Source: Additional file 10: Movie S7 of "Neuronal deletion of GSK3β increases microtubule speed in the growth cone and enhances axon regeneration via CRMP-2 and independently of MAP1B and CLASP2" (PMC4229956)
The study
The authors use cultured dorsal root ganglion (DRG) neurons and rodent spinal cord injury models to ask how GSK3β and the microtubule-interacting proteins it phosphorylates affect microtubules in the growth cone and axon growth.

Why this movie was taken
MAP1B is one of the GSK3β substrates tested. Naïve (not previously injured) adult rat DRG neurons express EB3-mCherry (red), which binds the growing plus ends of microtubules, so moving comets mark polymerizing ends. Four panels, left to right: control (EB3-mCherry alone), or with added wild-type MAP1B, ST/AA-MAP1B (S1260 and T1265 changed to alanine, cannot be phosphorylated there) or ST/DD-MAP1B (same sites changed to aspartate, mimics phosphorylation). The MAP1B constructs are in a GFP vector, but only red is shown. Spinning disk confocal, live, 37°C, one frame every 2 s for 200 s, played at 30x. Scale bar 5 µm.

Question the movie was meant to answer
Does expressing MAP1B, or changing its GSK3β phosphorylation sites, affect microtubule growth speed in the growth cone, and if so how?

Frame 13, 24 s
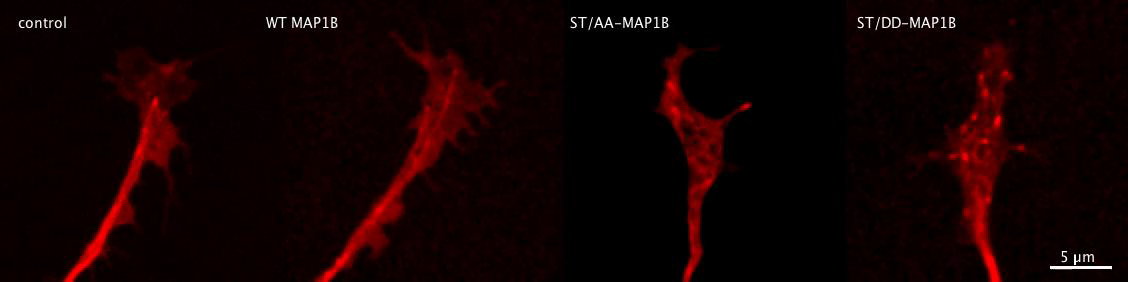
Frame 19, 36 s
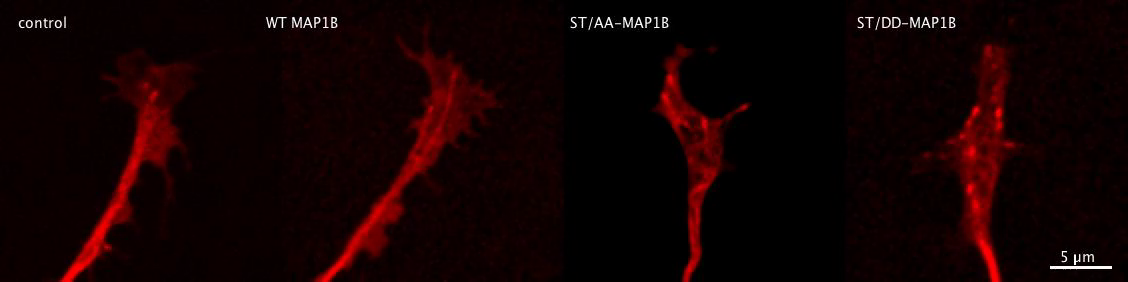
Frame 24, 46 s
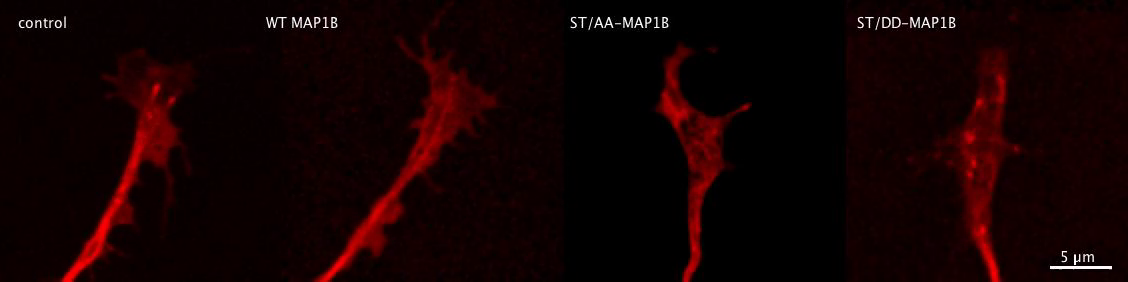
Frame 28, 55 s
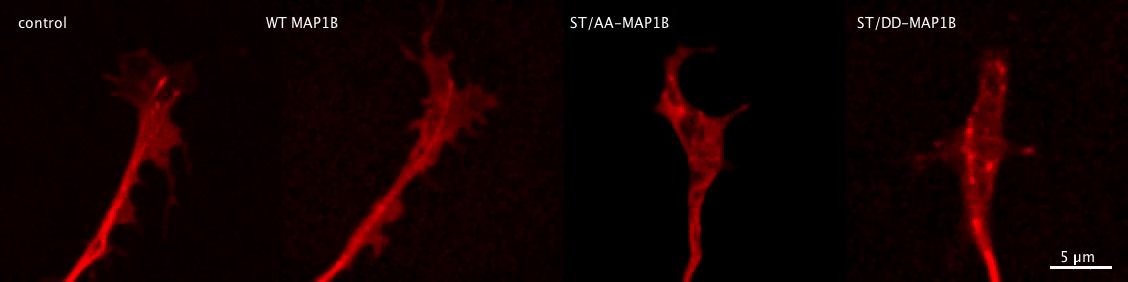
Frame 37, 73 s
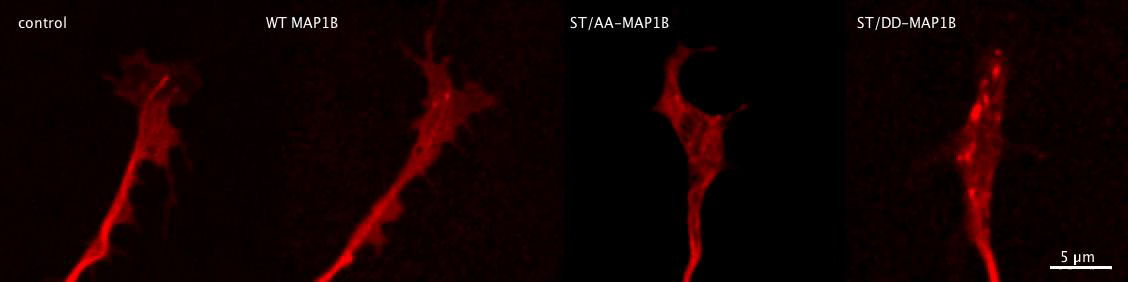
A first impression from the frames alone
A faint line of EB3 crosses the neck and seems to join the filopodia on its two sides. Seen: around 36-57 s, clearest at 44 and 57 s, thin EB3 lines run across the neck, at right angles to the shaft, and line up with the filopodia on both sides. Weaker crosswise streaks return near 160 s. The notes treat the filopodia as separate destinations and do not explain this structure. Inference: microtubules may run transversely from one filopodium through the neck into the other, which would make the neck a crossing point of an axial and a transverse array. Alternatively, one long filopodium passes under or over the neck and is seen through it, or an actin-based rib or arc there carries EB3. A transverse array could also supply ends that later turn toward the shaft.

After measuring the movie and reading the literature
A microtubule turns sideways into a side protrusion
In one growth cone, a faint line follows the path of one growing microtubule end that left the shaft, crossed sideways and entered the right-hand finger-like protrusion, and nothing was seen growing across from one side's protrusion to the other's.

What cannot be tested comes first: there is no tubulin or actin channel, no z-stack and only one ST/DD cell. The account below rests on one line and one crossing comet.

The line is real. In the average of frames 18-30 it is a slightly tilted ridge that leaves the left shaft bundle, crosses the right-hand part of the neck and runs without a break into the right filopodium. It is brighter than its flanks in 13 of 13 frames and on average darker in every later block. It is less special by persistence alone: at a loose cut, 2 of 36 other heights do as well.

Its history explains it better. In frames 9-18 one bright comet starts at the left shaft bundle, travels along this line and enters the right filopodium at about 11 um/min. A comet then proceeds from the filopodium base to its tip by frame 32. The simplest account is a microtubule, or a few on one track, that bends out of the shaft and is faintly labelled along its length. Whether the slow stretch in frames 18-23 is a pause or a change of microtubule is unresolved. I first read the loss of the line as shortening; raw profiles show a passing comet and an upward shift of the peak at frames 31-33, and distal sharpness drops in frames 33-36, so that part stays untested.

The link from filopodium to filopodium is not supported. No comet crosses between them in two kymographs. Of 25 automatic filopodial tracks, 10 move outward, 1 moves slowly inward and 14 have no net movement. Independent outward growth from a shared bundle would look like a bridge; a static bridge is not excluded. The streaks near 160 s are not a clear return.

None of 4 other movies and none of 3 other panels shows a like line, but side filopodia are few, so the test is weak. Comet streaks also enter an ST/AA filopodium, and the paper's Figure 7D shows microtubules reaching into extensions in control and ST/AA cones; nothing ties this to ST/DD.

The paper reports speed and acetylated/tyrosinated ratio, without mention of sideways growth. The nearest result is a sideways minority of comets in wild-type and MAP1B-null DRG cones; filopodial entry is also known, and phosphomimetic MAP1B raises cortical branching. What is left is one followed path: an example of a known behaviour.

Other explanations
1. One microtubule bundle continuous from filopodium to filopodium (first reader). Against: 0 crossing comets between filopodia, outward growth on both sides, and the tracked comet starts at the left bundle. A static lattice or two overlapping opposite bundles is not excluded. About 0.08.
2. A filopodium over or under the neck with cytosolic EB3. Against: a comet runs on the line, and the filopodium outlasts it. For: the filopodium base also dims (61 to 31) and distal sharpness drops at frames 33-36. About 0.08.
3. Actin rib as the sole cause. Does not predict the comet; a rib guiding the microtubule is compatible with the best explanation. No actin channel. About 0.06.
4. Compression bands or rims between dark organelles. Fits the 160 s streaks; for frames 18-30 the tilt and continuity into the filopodium speak against it. About 0.08, including the non-specific result at the looser cut.

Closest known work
Nearest: PMC6056669 (opened), EB3 in cultured mouse DRG growth cones, wild-type and MAP1B-null. Same: 82-88% of comets anterograde, a minority sideways or retrograde. Differs: statistics; in passages read no sideways path is followed into a far-side filopodium. Left as new: only this one followed path.
PMC8899016 (opened): plus-tip entry into sensory axon filopodia is required for branch maturation. Differs: SARM1, no crossing path in passages read.
PMC6884004 (opened): Drosophila; off-track microtubules enter filopodia, comets die at filopodial tips. Differs: organism, Efa6.
PMC10987652 (opened): MAP1B S1260D/T1265D/S1391D increases cortical interstitial branching. Differs: no microtubule followed across the shaft in passages read.
PMC12876149 (opened): EB3 direction in adult DRG neurites, along the axis only.

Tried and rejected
Crossing comet on 2 left-to-right kymographs: none found, while outward comets were seen by the same method. Automatic polarity count: 10 out, 1 in, 14 without net movement; crude. Return near 160 s: not supported. Duplicate frames: none. Persistence null: separates at 6 levels, fails at 3. Line and filopodium-base intensity correlate, r = 0.50 (shifted series 5-95%: -0.26 to 0.26), inflated by shared comets and bleaching. Exact timing of loss as proof of catastrophe: withdrawn after raw profiles. Focus: mixed. S5 filopodia: no clear comets.

